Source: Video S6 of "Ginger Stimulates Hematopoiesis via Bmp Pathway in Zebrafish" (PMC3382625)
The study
The authors expose zebrafish embryos to ginger extract or its purified compound 10-gingerol (10-G) and test whether, and by what signalling, these affect blood cell formation, including after chemically induced anaemia.

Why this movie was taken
It belongs to a set used to count circulating red cells in the caudal artery, the part of the dorsal aorta in the tail beyond the proctodeum. The live, anaesthetised Tg(gata1:dsRed) fish has dsRed in erythroid cells, shown here as white on black. It received phenylhydrazine (0.5 µg/ml, which destroys red cells) from 33 to 48 hours post-fertilization, was washed, then kept in 10-G (1 µg/ml) from 54 hours and filmed at 6 days. The comparison is Video S5, phenylhydrazine without 10-G. Single fluorescence panel; 100 frames at 40 frames/s (2.5 s); the field is given as 327 × 246 µm. No structures, clock or scale bar are labelled in the frames.

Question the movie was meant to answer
How many fluorescent erythroid cells pass through the filmed stretch of caudal artery in this 10-G-treated fish, and how fast do they move?

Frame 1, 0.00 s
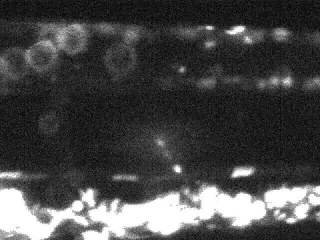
The tail of this 6-day larva carries blood away from the heart in the caudal artery, with return through the ventral caudal vein. Around that vein lies the caudal haematopoietic tissue, where, from other work, larval blood progenitors multiply and mature. The gata1 promoter drives dsRed in erythroid cells, so the reporter marks both circulating red cells and their precursors. Phenylhydrazine destroyed red cells early on; the experiment asks whether later 10-G helps replenish them, and the count of cells passing along the artery is the readout.

At this instant the artery, probably the dark channel just dorsal to the saturated ventral band, carries only a few well-separated erythroid cells. They appear as streaks about 25 µm long, longer than a red cell, so motion during the exposure probably stretches them. The ventral band is probably the vein and haematopoietic tissue packed with erythroid cells, though saturation hides whether they are flowing or resident. Spots on an oblique line rising from the artery may be cells in an intersegmental vessel. The dim rings and spots further dorsally, some about 30 µm across, are too large or uncertain to call red cells. One frame cannot show flow direction, speed or recovery.

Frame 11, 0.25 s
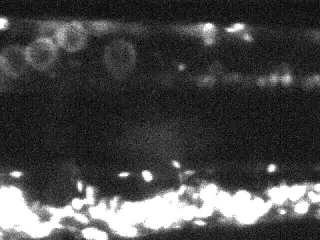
Arterial flow is pulsatile, and this interval catches it slowing, probably as the heart passes from ejection into filling. Several well-separated erythroid cells travel the same way along the caudal artery, presumably tailward. One followed throughout falls from roughly 900 µm/s to 300 µm/s, and the streaks shorten as their neighbours slow too, confirming that motion during exposure stretched them. Counts and mean speed therefore need whole cardiac cycles.

Blood also drains ventrally. Cells in the oblique vessel move down, and the lower one passes the artery's level to merge with the ventral band, so this is probably an intersegmental vein, not an artery branch as I implied. The smallest dim ring also moves ventrally, sharpening into a compact cell at the band: it was an out-of-focus erythroid cell. The larger rings stay put, so they are not circulating cells.

Whether 10-G caused this supply of cells cannot be judged without Video S5.

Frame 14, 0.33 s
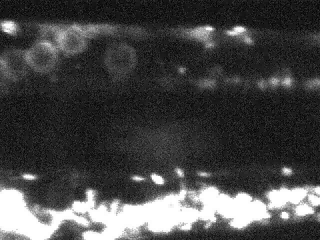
The heart is still between pushes, and arterial flow is running down without stopping or reversing. Five erythroid cells in the caudal artery all keep advancing the same way at roughly 150-200 µm/s, slowing together at the end; elastic recoil of upstream arteries probably sustains this low flow. None enters or leaves the filmed stretch, so a count confined to this phase would miss them.

Each cell now moves only about 3-6 µm per frame, so its outline shows more of its own shape. Fish red cells are elliptical, nucleated discs, and the leading cell changes from rounded to tilted to broad, probably by tumbling.

After allowing for a small ventral shift of the whole tail, the intersegmental cell still descends at about 80 µm/s, supporting venous drainage. In the ventral band, the upper rounded clusters hold their places while cells along its lower edge stream the opposite way to the arterial cells, at roughly 200 µm/s. That edge is therefore a venous channel, almost certainly the caudal vein, running beside what are probably resident haematopoietic cells; since the vein drains toward the heart, the arterial cells are heading tailward.

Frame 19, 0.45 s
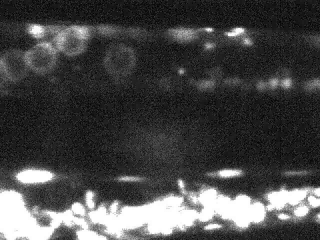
The heart delivers its next push, and the caudal artery answers: all the erythroid cells in it accelerate the same way, tailward. One followed throughout climbs from roughly 400 to just over 1000 µm/s, then begins to ease, while the cells stretch into streaks again. During the push a dimmer cell catches the bright one ahead of it, and the two then travel as one streak with a faint tail, so a count at this phase would take two cells for one. One cell leaves the filmed stretch and one very bright body enters at about 900-1000 µm/s, so traffic comes with the pulse, as the slow phase predicted. Allowing for motion, that body still spans some 15 µm, too large for one ordinary red cell. It may be a small clump, or a strongly labelled cell enlarged by saturation, so counting it as one is uncertain.

Small vessels feel the push less. The intersegmental cell, briefly overlapped by arterial cells, seems to descend only about 10 µm. Along the dorsal edge, a bright spot quickens from about 130 to 300 µm/s in the tailward direction and a blurred patch drifts the opposite way. These are probably erythroid cells in the dorsal longitudinal vessels, so some dorsal signal I left uncertain is circulating.

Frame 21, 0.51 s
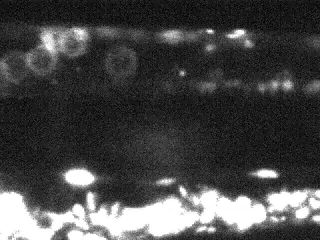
The heart's push is already fading, and flow in the caudal artery decelerates along the whole filmed stretch. The three erythroid signals still visible, one of them the merged pair with its faint tail, slow together: the very bright body falls from about 1070 to 740 µm/s, the other two from roughly 830 to 640 µm/s. The leading cell leaves and none enters, so passages continue briefly after peak flow.

The bright body gains on the cell ahead, perhaps because it rides a faster layer of the flow. As it slows its streak shortens from about 39 to 32 µm, while its apparent width grows from 14 to 18 µm. Less smearing concentrates its dsRed signal and enlarges the saturated area, though rotation could contribute; clump or single cell remains unresolved.

The intersegmental cell still descends at roughly 80-100 µm/s, after allowing for tail shift, so its drainage barely follows the arterial pulse. Dorsally, the bright spot stretches ventrally, probably as a cell turns into a descending vessel, and the blurred patch continues against the arterial direction.

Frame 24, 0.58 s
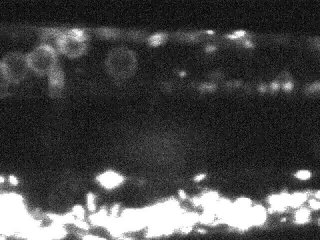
The heart remains between pushes, so the caudal artery loses speed along the whole filmed stretch. Yet two erythroid cells enter in single file, the first advancing at roughly 350-400 µm/s by the end, so low flow still adds to the count; cell spacing matters as well as the pulse.

The very bright body slows from about 520 to 310 µm/s and now falls behind the cells ahead, both near 420 µm/s. My "faster layer" idea therefore cannot be a fixed property: the cells probably shift between flow layers or tumble. Even slowed, it spans about 27 by 19 µm against roughly 8-9 µm for the newcomers, with no separate lobes; clump or saturated single cell remains open.

The dorsal bright spot turns ventrally and descends about 40 µm, averaging near 500 µm/s, confirming a descending vessel, probably another intersegmental vein. It blurs, presumably leaving focus. The dorsal patch travelling against arterial direction slows and sharpens into a compact body, consistent with a circulating cell.

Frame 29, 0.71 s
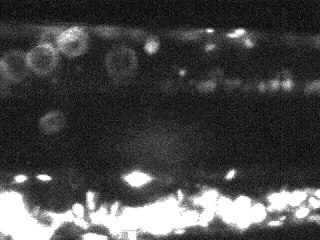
The heart is still between pushes, so caudal-artery flow keeps running down without stopping or reversing. The lead erythroid cell leaves and none enters; the other four slow to roughly 130-200 µm/s. The first newcomer outpaces the second, doubling their gap to about 24 µm, as expected if they ride different flow layers. The very bright body now moves only about 3-5 µm per frame yet still spans some 30 µm, so motion smear cannot explain its length; clump or saturation glare remains open.

The cell in the descending vessel travels about 45 µm ventrally, slowing from roughly 470 to 235 µm/s, so this probable intersegmental vein seems to share the arterial slowdown. As it leaves focus it opens into a dim ring about 25 µm wide. Ring size therefore does not exclude red cells, as I first argued: the stationary rings could be out-of-focus, resident erythroid cells or other bright spots. The compact dorsal body also turns ventrally, at about 60 µm/s, perhaps entering another descending vessel.

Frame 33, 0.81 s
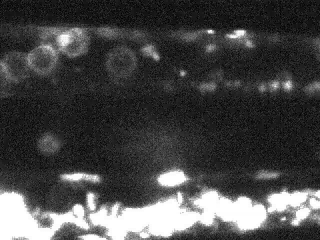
The heart's next push reaches the caudal artery, and all four erythroid cells in it accelerate the same way. The very bright body climbs from about 130 to 630 µm/s. None enters or leaves yet, so arrivals lag the speed-up. This surge starts about 0.4 s after the last, suggesting roughly 150 beats per minute; the whole movie would then sample about six beats.

The two newcomers separate slightly, then the rear one catches up until their streaks meet, so they could be miscounted as one. The very bright body stays about 30 µm long despite its fivefold acceleration and becomes blunter; rotation probably offsets added smear, and its identity stays open.

The erythroid cell in the descending vessel continues ventrally at about 220 µm/s without a matching surge, as expected if small vessels damp or delay the pulse, and its ring fills in as it nears focus. The compact dorsal body descends slowly and elongates obliquely, perhaps as a cell deforming in a narrow vessel or two overlapping cells.

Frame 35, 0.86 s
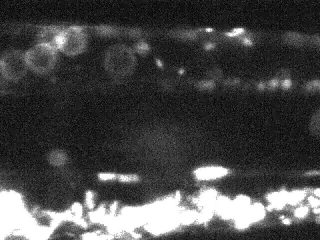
The heart's push approaches its peak in the caudal artery, and cell speeds level near 800 µm/s: the very bright body rises from about 750 to 850 µm/s, while the two newcomers hold near 780-800 µm/s. The lead erythroid cell, fastest at roughly 1100 µm/s, is leaving the filmed stretch, and none enters behind. The newcomers remain end to end but separable. The bright body lengthens to about 36 µm and narrows, consistent with smear; its identity stays open.

Smaller vessels now respond. The cell in the descending vessel quickens from about 250 to 430 µm/s, supporting delay over complete damping of the pulse. At the tailward edge, a dim body shifts dorsally, possibly an out-of-focus erythroid cell rising in an intersegmental artery. Dorsally, another blurred patch runs against arterial direction at roughly 750 µm/s.

The elongated dorsal body separates into two erythroid cells that part company: a small one descends at about 200 µm/s while the rounded one edges back headward at roughly 100 µm/s. That favours two overlapping cells over one deforming, dividing where a descending vessel leaves the dorsal longitudinal vessel.

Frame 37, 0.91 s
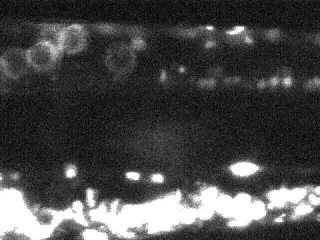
The heart's push has passed its peak, and the caudal artery is losing speed along the whole filmed stretch. The very bright body falls from about 850 to 590 µm/s, and the two newcomers from near 800 to roughly 450-520 µm/s. The front newcomer stays faster, so their streaks shorten and part again, showing they are two cells. Peak flow comes about 0.4 s after the last peak, supporting roughly 150 beats per minute. Two dim bodies, probably erythroid cells, enter only now, the first at about 400 µm/s, so arrivals again trail the pulse.

Small vessels peak later. The cell in the descending vessel reaches about 480 µm/s, then eases to about 330 µm/s, sharpening into one compact erythroid cell as it nears the artery's level. The small dorsal cell still quickens, to about 300 µm/s, consistent with a delayed pulse. The dorsal patch running against arterial direction slows and becomes more compact. The dim tailward-edge body disappears, leaving its intersegmental-artery identity unconfirmed.

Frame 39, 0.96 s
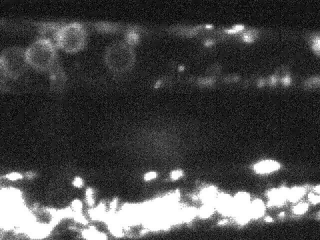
The heart is between pushes again, so flow in the caudal artery keeps running down: the very bright body slows from about 490 to 420 µm/s and the two newcomers from about 410 to 350 µm/s. No cell leaves. The two entrants advance at roughly 300-350 µm/s; the rear one, which I called dim, is brightly labelled now that it is fully in view.

The cell in the descending vessel slows slightly, to around 300 µm/s. It crosses the artery's level without joining arterial traffic and nears the ventral band, strengthening the case for an intersegmental vein. The small dorsal cell has also slowed, to about 200 µm/s, and now slants against the arterial direction as it descends, whereas the deeper cell slants with it. This fits the chevron course of intersegmental vessels, whose apex points headward in zebrafish, and supports tailward arterial flow.

Its former partner, the rounded dorsal cell, meanwhile travels headward at roughly 140 µm/s along the dorsal longitudinal vessel, so one cell took this descending branch and the other passed it by. A bright body appears dorsally at the tailward edge, probably another circulating erythroid cell, but its vessel is unclear.

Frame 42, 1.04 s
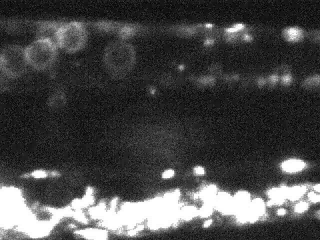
The heart is still between pushes, and the caudal artery keeps slowing: the very bright body falls from about 450 to 300 µm/s and the two newcomers from 300-350 to 190-230 µm/s, the rear one slowest. The later entrants hold near 320 µm/s, so they close on those ahead. Their bright cell now carries faint extensions in front and behind. The front one is the dim entrant, nearly joined to it, and the rear one may be a third cell, making this count uncertain.

The cell in the descending vessel reaches the ventral band and merges with its saturated signal, further supporting an intersegmental vein. Upstream, a dim ring descends at roughly 250-350 µm/s, probably another out-of-focus erythroid cell on a similar route, while the small dorsal cell slows to about 110 µm/s.

The dorsal body from the tailward edge travels against the arterial direction, slowing to roughly 340 µm/s. This confirms that it is moving with blood, probably in a dorsal longitudinal vessel draining toward such veins.

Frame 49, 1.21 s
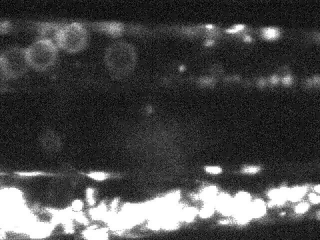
The heart finishes one interval and delivers its next push. Caudal-artery speeds bottom out near 130-160 µm/s at about 1.1 s, then climb from about 1.16 s; the two newcomers end at 600-660 µm/s and the bright cell behind them at about 760 µm/s. This onset, about 0.4 s after the last, again supports roughly 150 beats per minute.

The very bright body finally leaves, unresolved, having taken nearly two beats to cross. A new erythroid signal enters as the push builds, so arrivals need not trail the pulse. At slow flow, the bright cell's extensions separate into spots ahead and behind, favouring three cells; acceleration smears them together again. A faint body also travels between the newcomers, probably a weakly labelled or out-of-focus cell that a count could miss.

The dorsal body moving against arterial direction slows to about 80 µm/s, then quickens to roughly 200 µm/s, showing that this vessel is pulsatile too. The dim ring and small dorsal cell keep descending, averaging about 240 and 100 µm/s.

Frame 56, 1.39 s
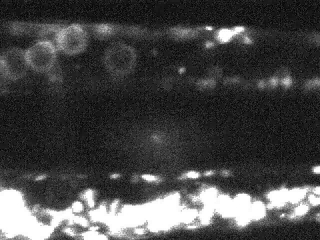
The heart's push peaks and fades within this interval, and caudal-artery flow follows. The bright cell reaches about 800 µm/s near 1.25 s, roughly 0.4 s after the last peak, then falls below 400 µm/s. The front newcomer leaves at about 1000 µm/s and the rear one only reaches the tailward edge. The erythroid signal that entered last starts near 1200 µm/s and closes on the bright cell. As smear lessens, the streaks resolve: two smaller spots precede the bright cell, and fainter ones trail the later entrant, with another cell entering behind. Cells therefore travel in clusters best counted at slow flow.

The out-of-focus ring descends, sharpens to a spot, crosses the artery's level and reaches the ventral band, so a second cell uses this probable intersegmental vein. The small dorsal cell quickens from about 80 to 200 µm/s and turns to slant tailward, tracing the chevron bend itself. The dorsal body surges to about 500 µm/s, then slows among stationary spots; overlap hides whether it lodges there.

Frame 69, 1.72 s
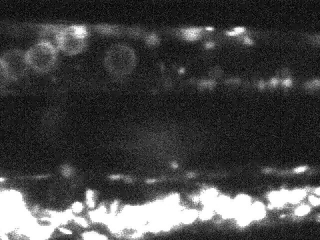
The heart finishes one interval and delivers its next push. Caudal-artery speeds bottom out near 200 µm/s around 1.5 s, then the bright cells reach about 800-860 µm/s by 1.65 s. Onset and peak again come roughly 0.4 s after the last, supporting about 150 beats per minute. The leading bright cell and its two small companions leave on the push, after crossing as a cluster. Several weakly labelled erythroid signals enter, smeared into faint lines that resolve into spots only as streaks shorten, so counts at peak flow would miss them.

A third, out-of-focus cell descends the upstream vein at about 290 µm/s on average, bending headward then tailward, and quickens to roughly 500 µm/s near the artery's level; another dim cell follows. This vein is thus a regular return route. The small dorsal cell slows to about 65 µm/s, then doubles its speed as it nears the artery's level, again responding late.

The dorsal body did not lodge: it separates from the stationary spots and continues headward, reaching about 230 µm/s.

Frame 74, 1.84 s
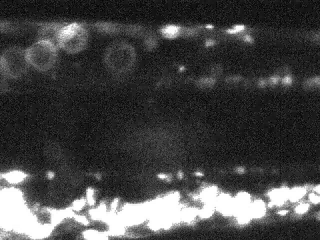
The heart is between pushes again, and caudal-artery flow runs down without stopping: one erythroid cell followed mid-stretch slows from roughly 550 to 250 µm/s. The bright leading cell and its follower leave early. As smear shrinks, the faint lines resolve into separate compact cells, again favouring slow flow for counting.

A second very bright body enters despite the fading flow, at about 260 µm/s, behind a small cell doing 340 µm/s. It moves only some 6 µm per frame yet spans about 25 by 12 µm, so smear cannot explain its size. Such bodies therefore recur in this blood, as clumps or very strongly labelled cells.

The third upstream vein cell passes through the artery's level, briefly overlapped by an arterial streak, and reaches the ventral band at roughly 300 µm/s, joining venous rather than arterial blood. Its dim follower descends at about 275 µm/s on average. The small dorsal cell, now level with the artery, still creeps ventrally at about 100 µm/s, and the headward dorsal body slows from about 200 to 80 µm/s.

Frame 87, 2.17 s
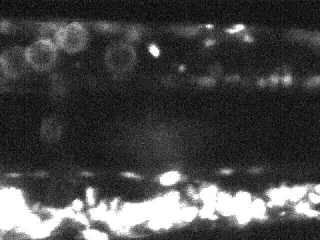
The heart delivers one more push and relaxes. Caudal-artery flow is still slow at 1.94 s, surges around 2.0 s, roughly 0.4 s after the last peak, then fades. The second very bright body goes from about 210 µm/s to a mean near 800 µm/s, then down to 290 µm/s. It still spans roughly 24 by 15 µm, so clump or strongly labelled cell remains open. Two small erythroid cells ahead pull away while a follower closes from behind. The body rides nearer the artery's ventral side, so it probably sits in slower flow near the wall. At least four weakly labelled signals enter behind it, again as a train following the push.

Venous return continues. The small dorsal cell finally merges with the ventral band, confirming its vessel drains past the artery. The headward dorsal body now turns ventrally, descending at about 130-160 µm/s. Upstream, the dim follower reaches the band. The rounded cell that passed the previous branch reaches the upstream vein, turns into it and descends at roughly 450-500 µm/s, blurring as it leaves focus. A second dim cell, arriving from the headward side, follows it down, so this vein collects dorsal blood from both directions.

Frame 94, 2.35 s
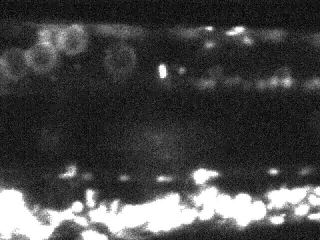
The heart is between pushes, and the caudal artery runs down without stopping. The small erythroid cell ahead of the second very bright body slows from about 420 to 200 µm/s. By the end several cells quicken slightly, probably the start of the next push, due about 0.4 s after the last. All seven arterial signals stay within the filmed stretch and none enters, so this phase adds nothing to the count.

Too slow for smear to explain it, the very bright body changes from an ellipse to a rounded mass, about 18 µm across, with a forward projection. Probably it has turned to expose an attached cell, favouring a clump, though one deformed cell remains possible.

Upstream, the out-of-focus vein cell slows from about 420 to 150 µm/s and sharpens at the artery's level, where an arterial cell overlaps it; another follows at about 300 µm/s. The bright dorsal cell descends at roughly 120 µm/s, turning nearly vertical, probably aligning with its vessel.

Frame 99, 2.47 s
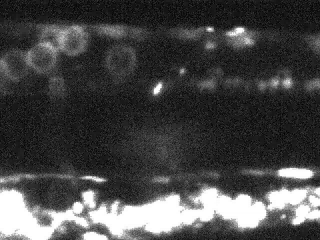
The heart delivers its next push, and caudal-artery flow accelerates throughout. The second very bright body climbs from about 350 to 1070 µm/s and nears the tailward edge, while its two small erythroid companions leave. A new bright erythroid streak enters at roughly 1000-1250 µm/s, followed by fainter ones. This surge peaks near 2.45 s, about 0.4 s after the last, so the movie samples roughly six beats, at about 150 per minute.

The bright body lengthens to about 37 µm and narrows to 10-11 µm as motion spreads its dsRed signal. Its forward projection keeps pace while fading, supporting an attached cell, though not proving a clump.

The upstream vein cell separates from the overlapping arterial cell, quickens from about 130 to 370 µm/s and reaches the ventral band; another dim ring emerges dorsally, probably taking the same route. The bright dorsal cell descends at roughly 145 µm/s, now slanting headward, repeating the earlier small cell's chevron path. Any benefit from 10-G still needs Video S5.

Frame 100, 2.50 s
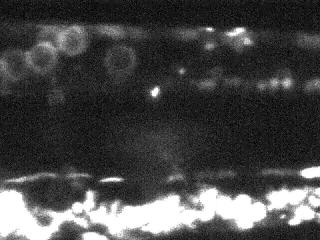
The heart's push has just peaked, and caudal-artery flow begins to ease while staying fast. The second very bright body slows from about 1070 to 950 µm/s and is partly out of the filmed stretch, its identity still unresolved. The bright erythroid cell that entered with the push slows to roughly 700-750 µm/s. Behind it, the faint continuous line parts into two streaks, so at least two more cells probably follow.

Small vessels are still fast: the upstream dim ring descends at about 460 µm/s, and the bright dorsal cell reaches roughly 200 µm/s, slanting headward, again fitting a delayed pulse. A blurred dorsal patch advances headward from the tailward edge, probably another returning erythroid cell.

Across the movie, arterial cells ranged from about 130 to 1200 µm/s over roughly six beats. Clustering, faint labelling and the two bright bodies leave the count uncertain, and this fish alone cannot show that 10-G restored its red cells.

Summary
Each heartbeat drives erythroid cells, marked by gata1-driven dsRed, tailward along the caudal artery. Speeds peak near 0.45, 0.86, 1.25, 1.65, 2.0 and 2.45 s, giving about 150 beats per minute. Between pushes the cells slow to roughly 120-200 µm/s but never stop or reverse, probably because elastic recoil upstream sustains flow. Many cells enter with or just after a push, others on fading flow, and increasingly in trains from about 1.2 s.

Blood returns by another route. Cells in the dorsal longitudinal vessels run headward and, near the headward edge, tailward, converging on two descending vessels, probably intersegmental veins. Cells in these cross the artery's level and reach the ventral band (in the upstream one near 0.25, 1.04, 1.39, 1.84, 2.17 and 2.47 s). They follow the pulse weakly, about 0.03-0.08 s late. Along the band's ventral edge, cells stream headward at a nearly steady 150-230 µm/s: this is the caudal vein, beside stationary, probably resident, erythroid cells of the caudal haematopoietic tissue. This loop, artery to dorsal vessel to intersegmental vein to caudal vein, matches the zebrafish trunk network described elsewhere (PMC10721208). Over 2.5 s the circulation repeats its cycle; blood formation and recovery are too slow to see here.

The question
The movie answers largely. Roughly 24-28 erythroid signals crossed mid-stretch in 2.5 s (18 if only brighter ones are counted), and about 35 were present in or entered the filmed artery. Instantaneous speeds ranged from about 120 to 1200 µm/s, averaging near 470. The first very bright body crossed in nearly two beats, averaging about 420 µm/s; 0.58 and 0.96 s show part of that crossing. Speed is the firmer result: faint trains (1.72 and 2.50 s), merging streaks (0.45 s) and large bodies make the count uncertain. In the fish of Video S5, without 10-G, only about 8-9 signals crossed mid-stretch, at a similar mean speed near 500 µm/s, so this treated fish carries two to three times as many cells rather than faster blood. Video S5 is displayed with a darker background, which could hide faint cells, and one fish each cannot show that 10-G caused the difference; replicate fish filmed over whole cardiac cycles are needed.

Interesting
1. Two very bright bodies, about 25-30 µm long even at slow flow, cross the artery (0.45-1.2 and 1.8-2.5 s). They may be erythroid clumps or strongly labelled cells enlarged by saturation; the second one's projection modestly favours a clump. In other zebrafish work phenylhydrazine makes red cells aggregate in caudal vessels (PMC12298986), but here it was washed out days earlier, and bodies of similar size pass in the untreated fish of Video S2, so neither phenylhydrazine nor 10-G need be the cause. Low-exposure, high-speed imaging with a nuclear label, in treated and untreated fish, would count the nuclei.

2. Circulating cells differ widely in dsRed brightness. This could reflect mixed ages, with newly made cells joining phenylhydrazine survivors, but focal depth and smear also matter, so I am unsure. Photoconverting erythroid cells after washout would separate old from new; sorting them would test maturity.

3. Cells in the probable intersegmental veins quicken slightly after the arterial peak, while the caudal vein hardly pulses. I am fairly confident of a damped, delayed pulse, but less sure whether its cause is vessel compliance or resistance. Cells in the upstream vein were often fastest just above the artery's level, so local narrowing may contribute. An endothelial reporter with simultaneous artery and vein tracking, while altering heart rate, would test this.

